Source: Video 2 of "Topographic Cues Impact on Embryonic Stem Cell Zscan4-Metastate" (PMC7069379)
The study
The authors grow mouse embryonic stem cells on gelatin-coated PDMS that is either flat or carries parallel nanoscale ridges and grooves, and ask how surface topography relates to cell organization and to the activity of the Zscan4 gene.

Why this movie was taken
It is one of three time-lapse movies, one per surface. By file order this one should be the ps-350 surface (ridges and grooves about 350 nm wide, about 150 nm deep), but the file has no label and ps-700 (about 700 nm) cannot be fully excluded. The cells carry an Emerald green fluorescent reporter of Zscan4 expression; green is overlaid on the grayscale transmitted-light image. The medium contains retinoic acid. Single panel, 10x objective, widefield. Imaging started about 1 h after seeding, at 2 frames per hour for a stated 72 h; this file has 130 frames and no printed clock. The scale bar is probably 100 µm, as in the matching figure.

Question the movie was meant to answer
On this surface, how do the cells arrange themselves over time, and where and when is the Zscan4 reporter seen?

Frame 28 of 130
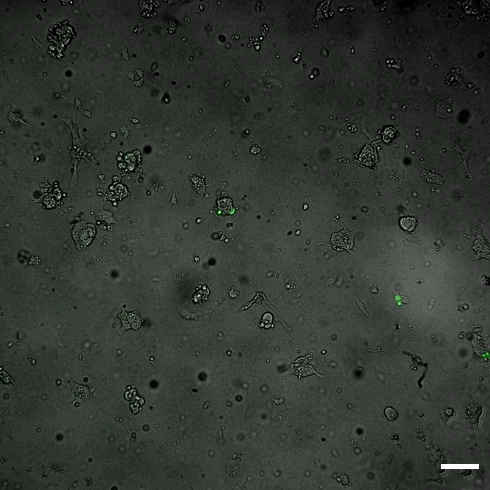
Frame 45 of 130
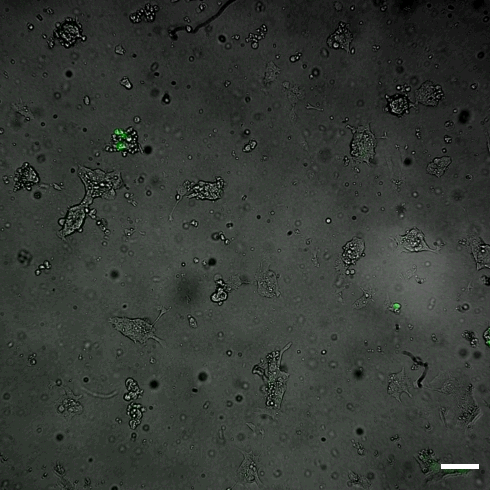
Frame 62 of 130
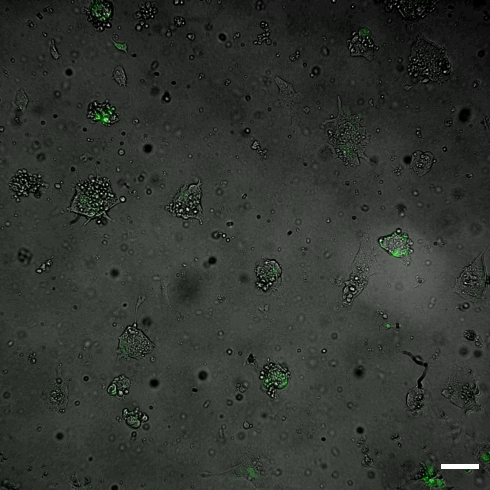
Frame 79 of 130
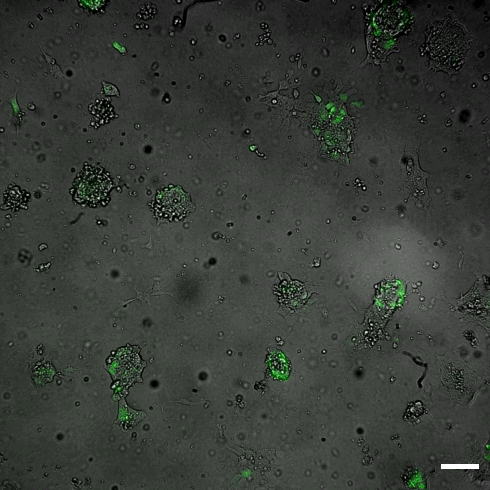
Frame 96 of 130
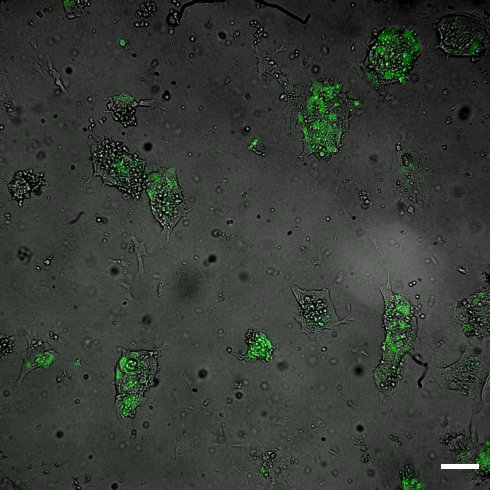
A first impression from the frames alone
Two clumps in contact for hours separated and took opposite reporter courses. Seen: the clumps are bridged at frame 28, pressed together at frames 30 to 37 and apart by frame 41. The lower one spread, sent out spikes and showed faint Emerald from about frames 41 to 45. The upper one stayed compact and dark, fused with a spread neighbour at frames 45 to 52, and became clearly patchy with Emerald only around frames 89 to 107. Inference: same medium and earlier contact did not set a common onset. The split in shape, spread versus compact, came at about the same time as the split in reporter state, so adhesion state or clonal history may set the delay. Brightening on opposite schedules is hard to explain by illumination alone.

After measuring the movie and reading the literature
Two touching stem-cell clumps light up hours apart
Two separately seeded clumps of mouse stem cells touched for about four hours, moved apart and switched on a fluorescent gene reporter roughly 15 hours apart, but colony pairs in the same dish often differ that much and cell shape did not account for it in this pair.

Untested first: there is one pair, no lineage marks and no raw fluorescence, so neither clonal history nor an effect of contact can be tested. The shape explanation could be tested roughly, and came out against.

Two clumps in the upper right of Video 2 do come together, part and switch on the Zscan4 reporter at different times. At frame 1 they are already separate, so nothing shows that they are sisters. The 'bridge' at frame 28 is a fibre-like filament attached to the upper clump: it spans the gap at frame 15 and swings from side to side until about frame 38, as debris would. Body contact lasts from about frame 30 to 37, roughly four hours.

The reporter difference is real. Weak green is first separable in the lower clump at frames 37-40, with none in the upper. By frame 81, 29% of the lower clump is positive and 0% of the upper, which reaches 23% only at frame 105. The lag is 29-35 frames (about 15-17 h) with the larger disc, 27-55 over all settings. A dome in the same dim corner brightens earlier, which rules out shading.

The link to shape fails on this pair. After fusing with a dark neighbour, the upper clump covers 1783 px at frame 60 against 1738 px for the lower and has no positive area; at frame 75 it is 2221 px and still dark. It rounds up as it becomes green. Across objects in three movies, mean green correlates with neither solidity nor texture contrast at frames 40-90; the one nominal exception (Video 1, frame 40, positive fraction) favours compact objects.

Is the lag unusual? Among tracked colonies, pairs differ by at least 29 frames in 22 of 66 cases here, 24 of 55 in the flat control and 42 of 91 in Video 3. Onsets outside frames 60-104 are censored and about half the tracks were lost, so these are rough fractions, but the pair is within the ordinary range. Heterogeneous Zscan4 activation under retinoic acid is established (PMC4740454), as is asynchronous single-cell activation (PMC4834046). What is left is a single case in which brief contact did not align two clumps, weakened by the later fusion.

The source paper does not discuss the pair, but Figure 2C shows this field at 48 h with bright and nearly dark colonies side by side. Figure 2 labels this field ps-700, whereas the supplement calls Video 2 ps-350; the surface should not be assumed.

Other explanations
1. Spread shape or adhesion sets early onset (first reader): about 7%.
- For: L was spread first and lit first (1 pair).
- Against: U was equally large and entirely dark at f60-75; the compact dome T lit at about f73-78, before U; green excess does not correlate with solidity (|rho| <=0.36, all p>0.05) or texture contrast (|rho| <=0.37, all p>0.1) in 3 movies at f40-90.
- Limits: crude 2D proxies, 15-28 objects per test; Video 1 f60 solidity is near threshold (rho 0.36, p 0.06, in the direction of compact = brighter), and with positive fraction instead of mean green, contrast at f40 in Video 1 gave rho 0.45, p 0.04, uncorrected. Both point to compact, not spread, objects being brighter.
- A size effect is not excluded: area vs positive fraction rho 0.47 (p 0.03) at f90 and 0.83 at f110 in the main movie, 0.74 at f110 in Video 1, partly built in because green enters the mask.
2. Clonal or founder-state memory: about 8% as the specific cause. For: L signal at f37-40, and Emerald needs time to accumulate, so promoter activity probably began before separation (inference). Untestable without lineage marks.
3. Fusion with a dark neighbour, or attached debris, delayed U: about 3%. For: the fusion is real. Against: U had no positive pixels before fusion.
4. Illumination or display artefact: about 2%. Against: dome T in the same dim zone; the f27/28 step precedes the divergence.

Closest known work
Nearest: PMC4740454 (opened by passages). Same reporter line; RA raises the Zscan4+ fraction, with 'spotted' expression in colonies and a 30-min time-lapse. Same: partial, heterogeneous RA induction. Differs: no colony onset times or contact history in the passages read.
- PMC4834046 (opened by passages): live lineages; Zscan4 goes with long cell cycles; sisters have similar cycle length. Same: asynchronous activation. Differs: single cells, no contact between clumps.
- PMC3857180 (opened by passages): Zscan4 cells non-uniform and clustered in colonies. Differs: images of stained colonies, no time course.
- PMC7069379 (source, opened): same movie.
- PMC6418128 (not opened, abstract opening): transcriptional memory in ES lineages.
Left as new: only one pair in which about 4 h of contact did not align onset.

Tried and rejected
- First segmentation by relative texture merged objects; replaced by local-energy masks checked by eye.
- Masks in a check are truncated by 13-px then 28-px discs, so areas are taken from a check.
- Disc means at f20-36 too noisy to claim an earlier L signal.
- Two fixed control discs (C1, C2): C2 stayed negative; C1, on another colony, became positive itself at f46-60, so it was not a clean null. That colony lit at about the same time as L.
- Shape predicting brightness: no consistent relation; the exceptions are listed under rivals.
- Automated tracking lost about half the objects.
- 6 literature searches: no paper on contact and separation of Zscan4 clumps.
- Not possible here: raw fluorescence, per-cell segmentation, lineage.

